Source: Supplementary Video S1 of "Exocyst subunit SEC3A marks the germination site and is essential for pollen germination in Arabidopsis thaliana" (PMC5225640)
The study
The exocyst is a protein complex that tethers secretory vesicles to the plasma membrane. The authors study a T-DNA insertion mutant of SEC3A, test how its pollen develops and germinates, and follow the SEC3A protein in living pollen.

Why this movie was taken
It is part of the live description of where SEC3A is in pollen placed in liquid germination medium. The single panel shows one pollen grain expressing SEC3A fused to GFP (green) from the pollen-specific LAT52 promoter; brighter green means more fusion protein. The plant background is probably wild type (Col-0), as in the matching still images, but this is not stated for the movie. Images were taken on a spinning-disc confocal microscope. There are 95 frames; the frame interval, the time since the grain was placed in medium and the length of the white scale bar are not given.

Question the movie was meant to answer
Where in the grain is SEC3A-GFP, and do its distribution, its brightness or the shape of the grain change over time?

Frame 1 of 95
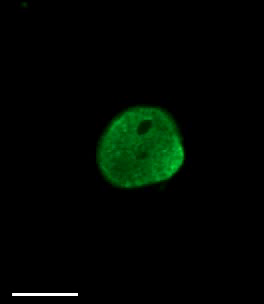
An Arabidopsis pollen grain is a large vegetative cell that carries two sperm cells and a vegetative nucleus inside a patterned wall with three apertures. In germination medium the grain takes up water, its cytoplasm polarises toward one site, and secretory vesicles deliver wall material and membrane there until a tube pushes out. The exocyst tethers those vesicles to the plasma membrane before they fuse. In yeast and other systems, SEC3 is one of the subunits that binds membrane lipids, so it could help mark where vesicles dock. The movie asks whether SEC3A gathers at such a site before the grain changes shape.

This grain appears hydrated, with a plump, bluntly triangular outline and no tube. SEC3A-GFP fills the vegetative cytoplasm, as expected if much of it is a soluble pool, but it is already enriched in a broad cortical patch at one blunt corner, about 1.6 times the typical level in the grain. That corner is probably a candidate germination site, although a local thickness of cytoplasm could also brighten it. It need not be an aperture, because Arabidopsis tubes can emerge independently of the apertures (PMC12043234). The rest of the cortex is only weakly and unevenly marked. SEC3A is excluded from a sharp oval near the opposite side and from a fainter central spot, which may be vacuoles, a nucleus or sperm cells; this single label cannot tell them apart.

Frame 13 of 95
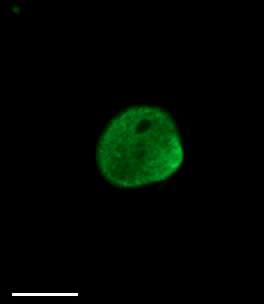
The grain is holding its polarity without yet growing. SEC3A stays concentrated at the same blunt corner throughout, as a cortical patch that grades inward into a brighter wedge of cytoplasm, and the grain keeps its outline with no bulge. Meanwhile the fine mottling of the cytoplasm keeps rearranging, probably by streaming, and a weaker accumulation on the flank across from the patch fades. One site thus persists while the surrounding cytoplasm mixes, which favours continuous retention or re-delivery of SEC3A there over a chance clump. A stable pocket of vesicle-rich or organelle-poor cytoplasm could still contribute, since a soluble marker is not shown for comparison.

The oval that excludes SEC3A barely moves, whereas the central spot loses contrast, probably because that compartment shifts slightly out of the focal plane. If this corner is the future germination site, the cell has selected it before any visible change in shape.

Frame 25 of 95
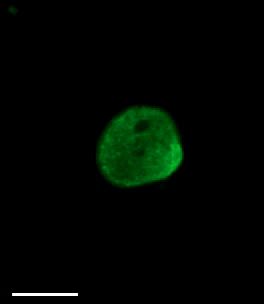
The grain keeps the same polar site, and SEC3A there holds up better than in the rest of the cell. The cytoplasm as a whole dims by about 8% over this interval, while the cortical patch and the wedge behind it lose only 2–3%, so the pole stands out more. The wedge does not thin: relative to the whole grain, the cytoplasm just behind the corner becomes richer in SEC3A. The patch withdraws slightly from the flank on the oval's side and strengthens on the other flank. If bleaching dims the whole grain evenly, the pole is being topped up, perhaps by vesicles arriving with SEC3A or by capture from the cytoplasm; a focal shift toward the pole's brightest level could do the same. The squared inner edge of the patch at the end of the interval is a compression effect and says nothing about its depth.

Between the oval and the central spot, a faint SEC3A-bright strip of cytoplasm begins to show beside the oval. The central SEC3A-poor spot regains contrast and the oval softens, which fits compartments moving through the optical section. The grain still has no bulge, so polarity persists without visible outgrowth.

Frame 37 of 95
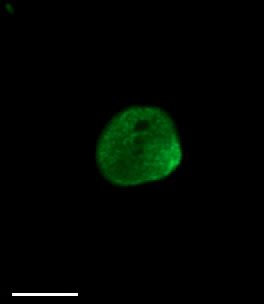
The grain keeps SEC3A at the same pole, and the SEC3A-rich cytoplasm behind the corner now reaches its greatest depth. The wedge holds its brightness while the rest of the cytoplasm dims by about 8%, so it reaches further inward from the cortex relative to its surroundings. The cortical patch itself dims by about 6%, so the gain is mainly in the cytoplasm behind it. Within the domain, the strongest signal lies toward the flank farther from the oval. This fits accumulation of a cytoplasmic pool, perhaps partly on vesicles, that backs the cortex, though exchange between the two is not measured here. The corner does not bulge; if anything its edge draws in very slightly, which could be drift or focus.

A third SEC3A-poor body gradually emerges between the oval and the central spot, bordered by the thin SEC3A-bright strip of cytoplasm. Three bodies in a row would fit the vegetative nucleus and two sperm cells, since LAT52 is active in the vegetative cell, but vacuoles remain possible without a DNA or membrane marker.

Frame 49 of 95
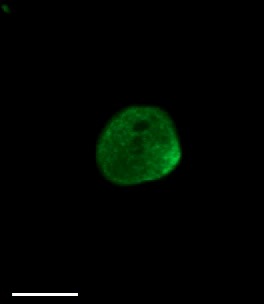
The grain still holds one SEC3A-rich pole without growing, and SEC3A now becomes more cortical within it. The cortical patch loses only about 2% of its brightness while the cytoplasm loses about 8% and the wedge behind the patch about 13%. Cortical SEC3A therefore gains on both, and by the end a strong band covers the corner and the flank farther from the oval, with a thinner arm still running toward the oval's side. On the way, the band reaches briefly further along the far flank and then draws back. This fits a polar domain whose position is stable while SEC3A passes from the cytoplasm behind it to the cortex, perhaps with docking vesicles. The transfer itself is not seen, and small focal changes could produce part of it. The corner shows no outgrowth.

The three SEC3A-poor bodies keep their order, although the two inner ones briefly run together, so the streaming cytoplasm does not scatter them. That would suit a linked vegetative nucleus and sperm pair, but does not rule out vacuoles. The strip of cytoplasm beside the oval persists for most of the interval, then breaks into segments, probably through movement of the strand or a slight change in focal plane.

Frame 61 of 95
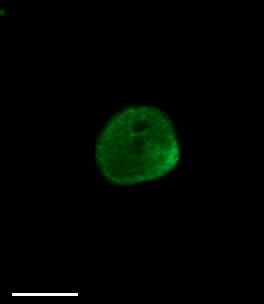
The grain keeps its pole, and SEC3A draws in toward the corner and then starts to decline. For the first few frames the cortex at the blunt corner stays at its strongest relative to the cytoplasm, while the band along the flank farther from the oval shortens and the arm on the oval's side also weakens. The domain therefore contracts on the corner from both sides. It then dims faster than the rest: over the interval the polar cortex loses about 12% and the cytoplasm about 6%. Something at the cortex appears to keep specifying the site, while SEC3A may be leaving it faster than it is replaced; a focal change could mimic the loss. SEC3A-rich cytoplasm still fans inward from the corner toward the central bodies, so the domain is not becoming purely cortical.

The corner again draws in very slightly while the opposite side stays put. This is the reverse of outgrowth, and could reflect a small loss of volume or a tilt or focus change.

The strip of cytoplasm beside the oval re-forms as a continuous line, so its earlier break-up was temporary. The two inner bodies remain distinguishable in line below it, the outer one larger and the inner one a small dark spot, so the row of three persists.

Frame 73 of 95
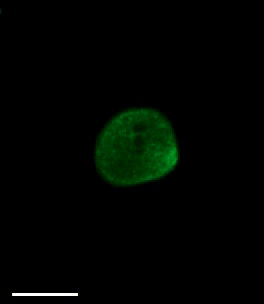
The grain keeps its SEC3A pole while the whole cell dims in step, with still no tube. The cortical maximum stays centred on the blunt corner, and the cortex, the SEC3A-rich wedge behind it and the general cytoplasm each lose about 10% of their brightness. The pole's contrast is therefore unchanged. That pattern is what bleaching or an overall focal change would give, and it offers no sign that SEC3A is leaving the pole or that vesicle delivery there has slackened. The earlier decline in polar contrast has, for now, stopped.

The focal plane, or the bodies themselves, probably did move: the oval flattens and loses contrast while the middle body becomes larger and more distinct, with a fainter third beyond it. The row of bodies stays in order, though its identity is still open. The strip beside the oval shortens into a small junction.

The corner and the opposite side shift together slightly, so most of this displacement is drift. The section also loses about 1% of its area, too little to interpret alone, and nothing grows out. Polarity persists at a nearly constant relative strength.

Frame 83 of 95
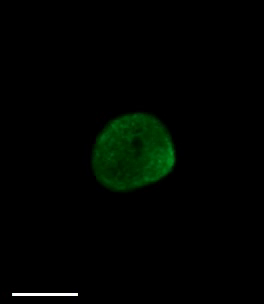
The grain keeps its SEC3A pole, but the domain shifts around the surface toward the oval's side while the cell still does not grow. The cortex weakens on the flank farther from the oval and strengthens on the near flank, leaving a narrower band over the corner and a little way toward the oval. At the corner itself, cortex and cytoplasm behind it keep the same proportion, so SEC3A is not simply thinning to the surface. Behind the band, SEC3A-rich cytoplasm remains as a dimmer, rounded zone, so a cytoplasmic pool still backs the cortical one. A lateral shift of the polar domain is one reading; in other work, germination-site RopGEF domains drift sideways in Arabidopsis pollen (PMC12043234).

A roll of the grain or a change of focal plane is a strong alternative. The grain moves abruptly in the last few frames and turns by about three degrees in the plane, while the oval shrinks to a slit and nearly disappears, the middle body grows larger and more distinct, and the third blurs into its inner end. Bodies moving within the cell could contribute. The section loses about 2% of its area, which the same movement could explain, and the corner's displacement is not outgrowth. The continued dimming cannot be read simply as loss of SEC3A.

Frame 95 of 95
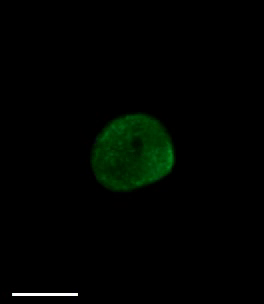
The grain ends the movie still polarised and ungerminated, with SEC3A confined more clearly to the cortex at the corner. A narrow band under the surface there stands out increasingly, because the SEC3A-rich cytoplasm just behind it fades faster than the band does. The cortex at the corner also loses a little ground to the general cytoplasm, so SEC3A is not building up. On the flank toward the oval the band is still visible, but it fades together with the cytoplasm behind it. A weaker cortical patch persists on the opposite flank. The pattern fits SEC3A bound at the plasma membrane outlasting a shrinking pool, perhaps on vesicles. Uniform bleaching would not change the balance between band and wedge; a small focal change could, although the middle SEC3A-poor body stays in view.

The grain now stays almost still, the corner looks a little flatter, and no bulge forms. The section has become smaller by about a tenth in area since the start, in small steps through the whole movie. Water loss or gradual movement through focus could each cause this; growth could not. Across the movie, SEC3A marks one site persistently while its amount and depth there fluctuate. That is consistent with a preselected germination site, but the movie ends before a tube could confirm it.

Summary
In germinating Arabidopsis pollen, the vegetative cell is expected to choose one site where vesicles deliver membrane and wall material. As part of the vesicle-tethering exocyst, SEC3A could help define that site.

Here the cell was already polarised in frame 1. SEC3A-GFP filled the cytoplasm but was enriched at one blunt corner, both in the cortex and in a wedge of cytoplasm behind it. This pole persisted for all 95 frames while the cytoplasmic mottling rearranged. Within it, SEC3A redistributed. The wedge deepened relative to the cytoplasm up to frame 37, the cortex then gained on the wedge and was strongest around frames 49–58, and polar contrast fell back by frame 61 and then held to frame 73. The domain shifted toward the oval's side by frame 83, when the grain also moved, and by frame 95 a thin cortical band stood out at the corner. Exchange between cortex and cytoplasm, perhaps through vesicle delivery, would explain this, but focal drift and bleaching contribute to uncertainty. No tube emerged. Real time is unknown.

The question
The movie answers this partly. SEC3A-GFP is cytoplasmic and persistently enriched at one cortical pole, clear in frames 1, 25, 49, 73 and 95. Relative to the grain's median, polar enrichment rises from about 1.6-fold to 1.8-fold at frame 49 and returns to 1.6-fold by the end. Absolute brightness falls by about 44% in pole and cytoplasm alike, probably largely through bleaching, so loss of protein is not shown.

The grain forms no bulge. Its section shrinks steadily by about 10% in area without becoming rounder. Dimming alone does not explain this; water loss, a roll or a gradual focus change could. Without germination, this movie cannot show that the pole predicts the tube site. In the companion movie of another SEC3A-GFP grain (Video S2), SEC3A is enriched at one pole, fades, returns, and the tube emerges there, while a neighbouring grain stays nearly uniform and ungerminated. That supports the link in one grain, and shows that polar SEC3A can fluctuate before outgrowth.

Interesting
First, polar SEC3A rises and falls relative to the cytoplasm (frames 1–95, highest near 49–58), and the cortical band at the corner outlasts the wedge at the end (frames 83–95). Membrane-bound SEC3A may turn over more slowly than a vesicle-associated pool. In other work, RopGEFs gather transiently at the future germination site, are lost, and return when growth starts (PMC12043234). Confidence is low to moderate, because focus changed. Photobleaching recovery at cortex and wedge, with a vesicle marker and a free fluorescent protein, would test it.

Second, up to three SEC3A-poor bodies lie in a row (frames 37, 49, 61 and 73) and keep their order as the cytoplasm rearranges. They could be the vegetative nucleus and linked sperm cells, or vacuoles. The row is reasonably clear when in focus, but its identity is uncertain. Z-stacks with nuclear, sperm and tonoplast markers would decide.

Third, a weaker cortical accumulation on the flank opposite the pole fades by frame 37 and returns by frame 95. It might mark a competing site, or merely thicker cytoplasm. It need not be an aperture, since Arabidopsis tubes can emerge independently of apertures (PMC12043234). Confidence is low. Aperture staining, a free fluorescent protein and imaging through germination would show whether such patches sit at apertures and disappear once a tube forms.

